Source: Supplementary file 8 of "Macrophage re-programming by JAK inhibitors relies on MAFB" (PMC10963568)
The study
The authors differentiate human blood monocytes into macrophages with GM-CSF for 7 days, with or without daily JAK inhibitor (such as Upadacitinib), and compare gene expression and functions, including how the cells handle apoptotic cells.

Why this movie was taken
It is part of the efferocytosis assay. Macrophages on a collagen-coated surface were mixed 1:4 with Jurkat T cells labelled with CellTrace Violet (blue) and, for the apoptotic condition, treated with staurosporine. The macrophages are unlabelled and seen in bright field. Single panel, live imaging at 37 °C. The file has no descriptive caption; it most likely matches the figure time-lapse of macrophages made with 100 nM Upadacitinib plus apoptotic Jurkat cells, imaged for 120 min at 2-min intervals, but the treatment is not labelled in the frames. No clock or scale bar is visible in the first and last frames.

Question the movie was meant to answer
How do the macrophages and the blue-labelled cells behave and interact over time?

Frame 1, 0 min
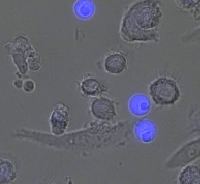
The system is efferocytosis, the clearance of dying cells by macrophages. In other work, apoptotic cells expose phosphatidylserine, which macrophages bind directly or through bridging proteins and receptors such as MerTK. Rac-driven actin then extends membrane around the corpse, and Rac inactivation with myosin contraction closes the cup [PMC10313764]; the phagosome later fuses with lysosomes. CellTrace Violet binds covalently to Jurkat proteins, so it should mark a corpse before and after uptake, although signal alone cannot separate attachment from engulfment. The experiment asks whether macrophages, probably differentiated under JAK inhibition, find, hold and ingest this prey.

At the start, the macrophages are adherent and varied: one is stretched along the collagen, a large one spreads a broad, thin margin, and several are rounder with fine protrusions that could probe their surroundings. Three strongly labelled Jurkat cells remain whole and round. Each has a rounded compartment that is dark in transmitted light without a clear loss of CellTrace, so a condensed nucleus is at least as likely as a vacuole; none shows obvious blebbing, so their apoptotic stage is unclear. Two sit together between a bristly macrophage and the end of the elongated one, within reach but not visibly enclosed. No macrophage holds a bright corpse, though faint signal in some could be autofluorescence or earlier uptake. The unlabelled blebbed cluster may be dying cells.

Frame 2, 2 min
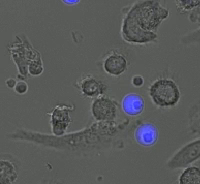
The macrophages are actively remodelling their edges but have not captured a corpse. The large spread cell has pulled in part of its thin margin, leaving a notch between two lobes. The small macrophage resting on the elongated cell has raised a ruffled crest at its free end. Changes this fast probably reflect Rac- and Arp2/3-driven actin turnover, which lets a macrophage sample its surroundings before any prey binds.

The labelled Jurkat cells stay round and intact, and probably drift passively because they do not grip collagen. One has nearly left the field, and the neighbouring pair has separated. The upper cell of that pair moved away from the spiky macrophage toward a rounded one, so any contact with the spiky cell was not a firm tether. A small unlabelled body, possibly an apoptotic fragment, has arrived nearby.

The faint signal in macrophages dropped along with the background, so it is weak evidence of earlier uptake. The blebbed cluster now bears changing, spiky edges, so it probably includes a living macrophage.

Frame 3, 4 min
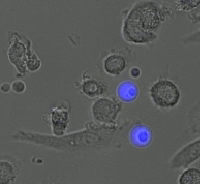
The macrophages keep sampling their surroundings, and prey now lies closer to them, but no capture is visible. The large spread cell has refilled its notch with thin, ruffled membrane within two minutes, so the earlier withdrawal was part of a protrusion-retraction cycle. The rounded macrophage beside the elongated cell has built a thicker ruffle on the side facing the upper Jurkat cell, which now sits almost against it. This could be an early response to prey, but neighbouring macrophages ruffle without prey nearby, so it may be chance.

Both labelled Jurkat cells stay round, with no membrane cup around them. The upper one moved more than half its width, in step with the small body beside it and nearly at right angles to the lower one, which shifted sideways like the loose unlabelled bodies near the blebbed cluster. Prey moving together with inert bodies supports passive drift over macrophage pulling, though the flow must differ from place to place. The small body, earlier called unlabelled, carries faint CellTrace signal, so it is probably a Jurkat-derived apoptotic fragment. The blebbed cluster has reshaped into two lobes split by a cleft, suggesting at least two cells in contact.

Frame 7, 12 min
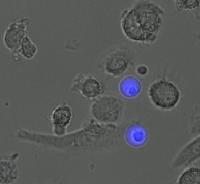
The macrophages are probing and repositioning without taking up a labelled cell. The rounded macrophage beside the elongated one pushed its ruffle up to the upper Jurkat cell by 6 min, then flattened and lost the ruffle, and a gap now separates them. If they touched, no stable adhesion followed, so the ruffle is now weak evidence of a response to prey. Either this Jurkat cell exposes too little "eat-me" signal or the contact was too brief.

The inner compartment of the upper Jurkat cell has shifted position, so that cell is probably rolling untethered. The two Jurkat cells now move in different directions, so a single uniform drift does not explain both. The lower one has edged toward the elongated macrophage's thin end.

Elsewhere, the macrophage near the apoptotic fragment has spread a thin fringe, while the large one has drawn in its margin. At the opposite corner, a small dark body has settled against another macrophage and stayed for several minutes, possibly bound debris. The two-lobed pair crawled together, still in contact.

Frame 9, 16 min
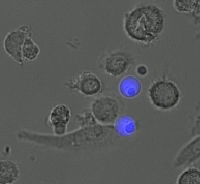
The lower Jurkat cell has made what looks like the first real contact with macrophages. It crept until 12 min, then sped up, moving about a quarter of its width by 14 min and half its width more by 16 min, and now sits against the tip of the elongated macrophage where that cell meets the rounded one. The upper Jurkat cell and the apoptotic fragment stayed put, so flow alone explains this poorly. A narrow dark process or fold at the elongated cell's tip now reaches the prey, so the macrophage may have tethered it and be pulling it in through actomyosin, though a chance collision remains possible. The Jurkat outline is less even and its inner compartment is off-center, consistent with rotation or early deformation. CellTrace signal stays bright and no enclosing cup is clear, so this is contact, not proven uptake.

The elongated macrophage also moved its ruffle onto its upper edge, away from the prey, so ruffling is not focused on the contact. The dark body I called possibly bound has separated from its macrophage, so it was not firmly held.

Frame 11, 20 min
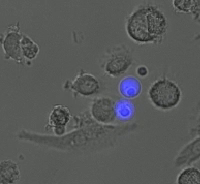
The lower Jurkat cell has passed from the elongated macrophage to the rounded one. By 18 min it overlaps the rounded cell's lower edge, and by 20 min it lies along that cell's flank, where a thin margin had been, next to the upper Jurkat cell. Its inner compartment keeps changing position, so the prey is probably rolling over the macrophage surface. Weak adhesion to membrane carried by actin flow could move it this way, but a passive nudge remains possible. The stationary upper Jurkat cell argues against general flow.

The dark line at the elongated macrophage's tip persists after the prey has left, so it was probably a cell edge or fold, not the tether I suggested. That macrophage now extends a thin process past the vacated spot without following the prey. CellTrace signal remains bright and whole. The prey's blurrier rim may mean it sits higher, perhaps on the macrophage's margin; no enclosing cup is visible.

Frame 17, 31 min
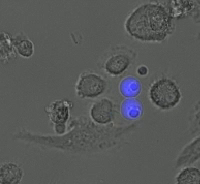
The rounded macrophage has released its prey without engulfing it. The lower Jurkat cell stayed on that macrophage's flank until 26 min, then came away by 28 min, leaving a gap that widened slightly. From about 24 min it has also touched the upper Jurkat cell, and as it left the macrophage it swung round that neighbour instead of drifting free, so the two prey may stick to each other and this may have helped break the macrophage contact. Its rim sharpened on release, supporting the idea that it had been sitting higher, on the macrophage's margin. At least eight minutes of contact without a cup suggests binding too weak, or signalling too poor, to drive phagosome closure; JAK inhibition need not be the cause.

A fine strand crosses the gap from the macrophage's edge toward the prey at 30 min. It could be an adhesive tether or nibbled prey membrane (trogocytosis), but any CellTrace signal in it is no stronger than the background. Both Jurkat cells stay round and bright, and the upper one's inner compartment has swung round, so it is rotating in place.

Nearby, the small macrophage beyond the rounded one has withdrawn its trailing projection and rounded into an oval closer to the prey. The large macrophage's sharp cleft has softened into a granular inner region, either overlapping cells or one reorganising, while its edge has reached a granular neighbour.

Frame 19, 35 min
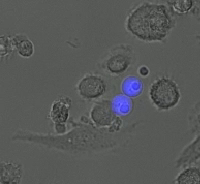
The rounded macrophage has regained the lower Jurkat cell. The prey started back by 33 min and by 35 min overlaps the macrophage's upper flank, while the upper Jurkat cell barely moved. The return across the gap where the fine strand lay makes an adhesive tether plausible, perhaps shortened by actomyosin. However, the lower prey stayed in contact with the upper one throughout and swung back round it, so adhesion between the two prey guides its path and a passive nudge could also have brought it back. Its inner compartment kept roughly the same orientation, which fits sliding or pulling better than rolling.

The macrophage has also widened toward its prey, and lobed ruffles have grown at its base, though some may belong to the elongated cell. One lies just below the prey and another on the opposite side, so the ruffling is not clearly a phagocytic response. CellTrace signal remains bright and whole with no enclosing cup: this is renewed binding, not proven engulfment.

Elsewhere, the granular cell beside the large macrophage has rounded up and pulled away from it.

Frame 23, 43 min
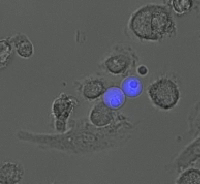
The lower Jurkat cell has moved over the rounded macrophage and now also touches its oval neighbour, so two macrophages may share the prey. It moved little until 39 min, then shifted quickly by 41 min, when it reached the oval macrophage, which showed a short, dark point facing it. That macrophage could be pulling through an actin-rich protrusion, but the rounded cell could equally have carried the prey into contact. All this time the lower prey stays against the nearly stationary upper one and swings round it, so the two are probably stuck together loosely enough to slide. The prey's inner compartment stays on its lower side, which again favours sliding over rolling. The prey looks slightly broader and paler, probably from a change in height; CellTrace signal remains whole and no cup encloses it.

The ruffles at the rounded macrophage's base have flattened or withdrawn while the prey remains bound, further weakening their link to phagocytosis. The upper Jurkat cell turns in place between 41 and 43 min.

In the large macrophage, a sharp internal boundary has returned, favouring two closely overlapping cells over one reorganising cell.

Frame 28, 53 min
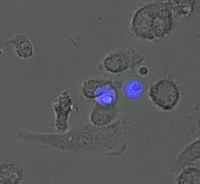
The oval macrophage and the lower Jurkat cell now overlap deeply, which could be the start of engulfment or simply stacking of one cell over the other. The prey stayed pressed against the upper Jurkat cell until 49 min; by 51 min it had shifted toward the oval macrophage and broken away from that neighbour, and by 53 min the overlap is deep. This directed separation fits a pull from the oval macrophage, in which receptor signalling drives actin-rich membrane over the corpse while actomyosin draws it inward, but forces are not visible.

The prey's inner compartment has switched from dark to very bright in transmitted light, and its thin rim has become a broad dark fringe. Both are expected if the prey has moved up or down out of the focal plane, so the dark border along its far side is weak evidence of a cup. The CellTrace signal itself shows no clear redistribution, although it is clipped at the bright spot. The upper Jurkat cell keeps its thin rim and dark compartment, so the change is local to the contacted prey, which has probably been lifted onto, or pushed beneath, its macrophages.

The elongated macrophage raises a curved ruffle at its broad end, away from the prey, so it is probably exploring rather than joining in.

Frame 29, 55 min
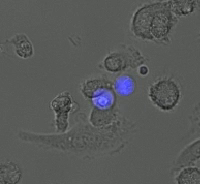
The oval macrophage is still holding the lower Jurkat cell, and may now be drawing in a second one. The upper Jurkat cell shifted slightly away by 53 min, then moved about half its width in two minutes toward the macrophage. By 55 min a short process carrying a small bright bead projects from the macrophage's margin into the gap and points at this prey, so an actin-rich extension or adhesive tether could have pulled it in, though passive drift is not excluded. The prey's inner compartment has become indistinct, probably because the cell turned or changed height.

The lower prey moved back toward the rounded macrophage, not deeper into the oval one, and its broad dark fringe moved with it. That fits a cell sitting out of focus at least as well as a wrapping cup, so engulfment of this prey remains unproven. Its inner compartment moved toward the centre and stays bright in transmitted light, so the prey can still turn, or its contents can shift.

The elongated macrophage's curved ruffle has mostly collapsed, consistent with brief exploration.

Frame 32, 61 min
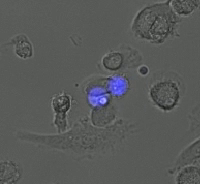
The oval macrophage now contacts both Jurkat cells. The lower prey first shifted slightly away from it, then by 61 min moved back and deeper, so that a dark macrophage edge now crosses the prey's middle instead of its upper side. The macrophage's granular body has meanwhile thinned into a broad, pale arc. This fits membrane being spent to spread over prey as actomyosin draws it in, although the macrophage could still be sliding above or beneath it.

The upper Jurkat cell moved in again until 57 min, paused where the beaded process reached it, and by 59 min the macrophage's edge lay against it. By 61 min it overlaps that edge, with fine protrusions around its outer side. A prey that approaches, stops at contact and is then covered makes active capture more plausible than drift.

The lower prey's inner compartment has gone from a ring to a compact, very bright spot in transmitted light, probably through rotation or a change in height. Persistent CellTrace signal cannot show phagosome closure or digestion.

The round, bristly macrophage nearby has spread a thin fringe without prey, so spreading alone is not evidence of phagocytosis.

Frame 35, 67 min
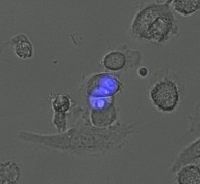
The oval macrophage now appears to be engulfing the upper Jurkat cell, the most convincing uptake so far. The prey moved inward about a fifth of its width per frame until 65 min and then slowed. A small ruffle stood at its outer side at 63 min, and by 65 min a smooth dark macrophage border had closed around that side, with fine protrusions beyond it at 67 min. Contact to apparent enclosure took about six minutes, which fits receptor-driven actin extending a cup while actomyosin pulls. A sealed phagosome is not proven, since membrane could simply lie over or under the prey.

The lower prey, contacted much earlier, still straddles the macrophage's edge, a dark line crossing its middle. Uptake there may have stalled, perhaps because the rounded macrophage also holds it or because it lies at a different height. Its compact bright compartment has shifted and broadened, so rotation or refocusing explains it better than lasting compression.

The elongated macrophage has spread a thin sheet between the small perched macrophage and the rounded one, without clearly reaching the prey.

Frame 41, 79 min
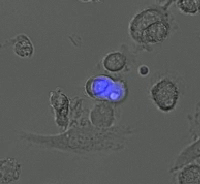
The oval macrophage keeps the upper Jurkat cell while the lower one leaves the rounded macrophage and stays with it. From 67 to 73 min the oval macrophage compacts around the upper prey, whose CellTrace signal sits inside a smooth border with the unlabelled cytoplasm pushed into a crescent opposite. This fits a cup closing or a phagosome settling inward, though sealing is still unproven.

The lower prey slides around this macrophage's edge, fastest between 71 and 73 min, and loses its overlap with the rounded macrophage, which flattens and becomes faint. It stays attached throughout, so adhesion to the oval macrophage probably won, with cortical actin flow carrying it. So large a slide means the prey was not locked in a cup before. By 77 min a fine fold crosses its outer side, which could be macrophage membrane starting a second cup. The broad dark fringe around the prey and its bright inner spot suggest that it still sits out of the focal plane, so the fringe alone is not evidence of a cup.

Nearby, the small macrophage perched on the elongated one lengthens over its stalk, and the elongated macrophage's thin sheet becomes thick and ruffled, both without prey.

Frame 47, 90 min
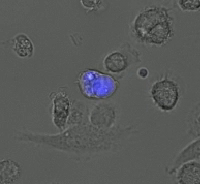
The oval macrophage now seems to hold both Jurkat cells. From 79 to 83 min its unlabelled crescent narrows as labelled material fills it. By 85 min the second prey has come back into focus as a smooth round body with a thin, sharp outline, and a nearly continuous border runs around both prey, strengthening the case for a second cup, though closure remains unproven. Its inner compartment loses its brightness as it refocuses, consistent with the prey settling to the macrophage's own level.

By 87 min the first prey's side is coarsely granular in transmitted light, with a bright rounded body, and its CellTrace signal has become dimmer than the second prey's. A corpse fragmenting in a maturing phagosome could look like this. So could granular macrophage cytoplasm spreading over a prey that is slipping under its neighbour, which is at least as likely, because the texture is in the transmitted light and the label shows no separate fragments. CellTrace does not report acidity.

Fine protrusions project from the border beside the first prey, and the whole assembly gradually shifts away from the rounded macrophage by about half a prey's width, so the macrophage is probably crawling with its cargo.

An unlabelled neighbour extends a thin ruffled sheet away from the prey, consistent with independent exploration, and another macrophage is entering the field.

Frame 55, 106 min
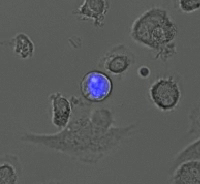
The oval macrophage has rounded up into one compact body with its prey inside, the best evidence yet that uptake is complete. The two-lobed outline persists at 92 min, but by 96 min a smooth, continuous border surrounds the labelled material and an unlabelled granular crescent of cytoplasm. Cortical actomyosin contraction after cup closure could do this quickly. By 104–106 min a narrow unlabelled rim also separates the label from the opposite border, as expected for internal cargo, though membrane sealing is still not shown directly.

The two prey are no longer distinguishable: their CellTrace signal forms one patch only about a fifth larger than a single starting Jurkat cell. The granular side where the first prey lay is now largely unlabelled cytoplasm, so that prey has probably moved under or over the second. They may be stacked, compressed or breaking down, and the smaller footprint alone cannot show digestion. The coarse texture and persistent bright spot over the cargo are features of the transmitted light, perhaps vacuoles or a refractile remnant, and do not report dye-rich fragments.

Nearby macrophages still ruffle and spread without prey, including one that has crawled into the field, and the small faintly labelled fragment remains uncaptured.

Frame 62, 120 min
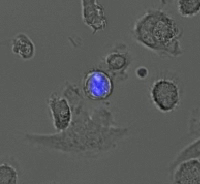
The oval macrophage keeps its cargo inside one rounded body to the end of the movie, so uptake looks stable rather than a passing embrace. After 108 min the CellTrace-labelled contents narrow, and from about 116 min they lie more centrally, with an unlabelled rim on both sides and a second contour inside the cell border. The macrophage itself also becomes slightly smaller. This fits prey held in phagosomes that the macrophage is compacting and moving inward. The total CellTrace signal falls by about a quarter in these 12 min, much faster than its gradual fade before uptake, with less of it clipped. Stacking alone would not remove signal, so breakdown or loss of dye is possible, but a focus shift could do the same; digestion and sealing remain unproven.

Its neighbours stay exploratory. The small unlabelled macrophage next to it extends a faint fringe toward the cargo-laden cell, the large macrophage throws out a broad ruffled sheet, and the sheet beside the small perched macrophage ruffles repeatedly. The macrophage that crawled into the field has become elongated, with a ruffled front. The round outline over the elongated macrophage, probably the flattened former competitor, breaks up after 116 min as that cell spreads further or is overlapped. The faintly labelled fragment remains uncaptured despite nearby cells, so capture is selective or depends on contact. Without a control, none of this can be credited to JAK inhibition.

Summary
Macrophages clear dying cells by probing, binding and enclosing them in actin-rich membrane, a sequence known from other work that fits this movie. From 0 to 16 min the macrophages ruffle and spread, while two CellTrace-labelled Jurkat cells stay round and free; a third leaves the field early. The lower Jurkat cell touches the elongated macrophage at 16 min, then the rounded one (about 18–26 min), separates, and is bound again by 35 min. From about 24 to 49 min it also stays against the upper Jurkat cell and swings round it, so the two prey probably stick to each other. By 41 min it also touches a small oval macrophage and overlaps it deeply by 53 min, probably stacked at a different height. The upper Jurkat cell makes contact at about 59 min yet appears enclosed first, by 65–67 min. Between 67 and 79 min the lower prey loses the rounded macrophage and stays with the oval one. By 96 min both prey seem to lie within one smooth border, and at 120 min an unlabelled rim surrounds the label. Phagosome sealing and digestion are not shown.

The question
The movie answers the question partly. Macrophages explore continuously, handle prey through reversible contacts, and one probably engulfs two Jurkat cells. Frames at 16 and 43 min show contact without enclosure, 67 min shows apparent cup formation, and 120 min best supports uptake, because label lies inside an unlabelled rim. The movement toward the oval macrophage, with a short process in the gap at 55 min, suggests active pulling, though forces were not measured. The other macrophages in view show no clear uptake. CellTrace cannot report sealing, acidification or degradation, and the prey's apoptotic state is unconfirmed. With one field and no control or labelled treatment, the movie cannot show whether JAK inhibition alters uptake.

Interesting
1. Two macrophages contact one prey, and the second keeps it. Macrophages may compete through adhesion strength or contractility, and the prey's own adhesion to its neighbour also shapes its path. I am fairly confident of the handover and of the prey-prey contact, but not of competition. Actin-labelled macrophages, with MerTK or myosin II inhibited in one partner, would test this.

2. The oval macrophage takes both prey, and the later-contacted one seems enclosed first. Meanwhile, the larger bristly macrophage that started beside them takes none. Macrophages may differ in appetite, a first meal may prime a second, or prey may differ in phosphatidylserine exposure. The ordering is moderately certain, its cause unknown. Annexin V imaging and per-cell meal counts across many fields, against chance encounter, would separate these.

3. At 120 min the labelled area is about that of one starting Jurkat cell, though two probably lie inside, and the total CellTrace signal has fallen by about a quarter since 108 min, much faster than its earlier fade. The prey may be stacked, but stacking alone would not remove signal, so breakdown, dye loss or a focus shift is needed too. The small footprint is clear; digestion is speculative. Confocal z-stacks with membrane and pH-sensitive dyes, with and without bafilomycin, would test this.

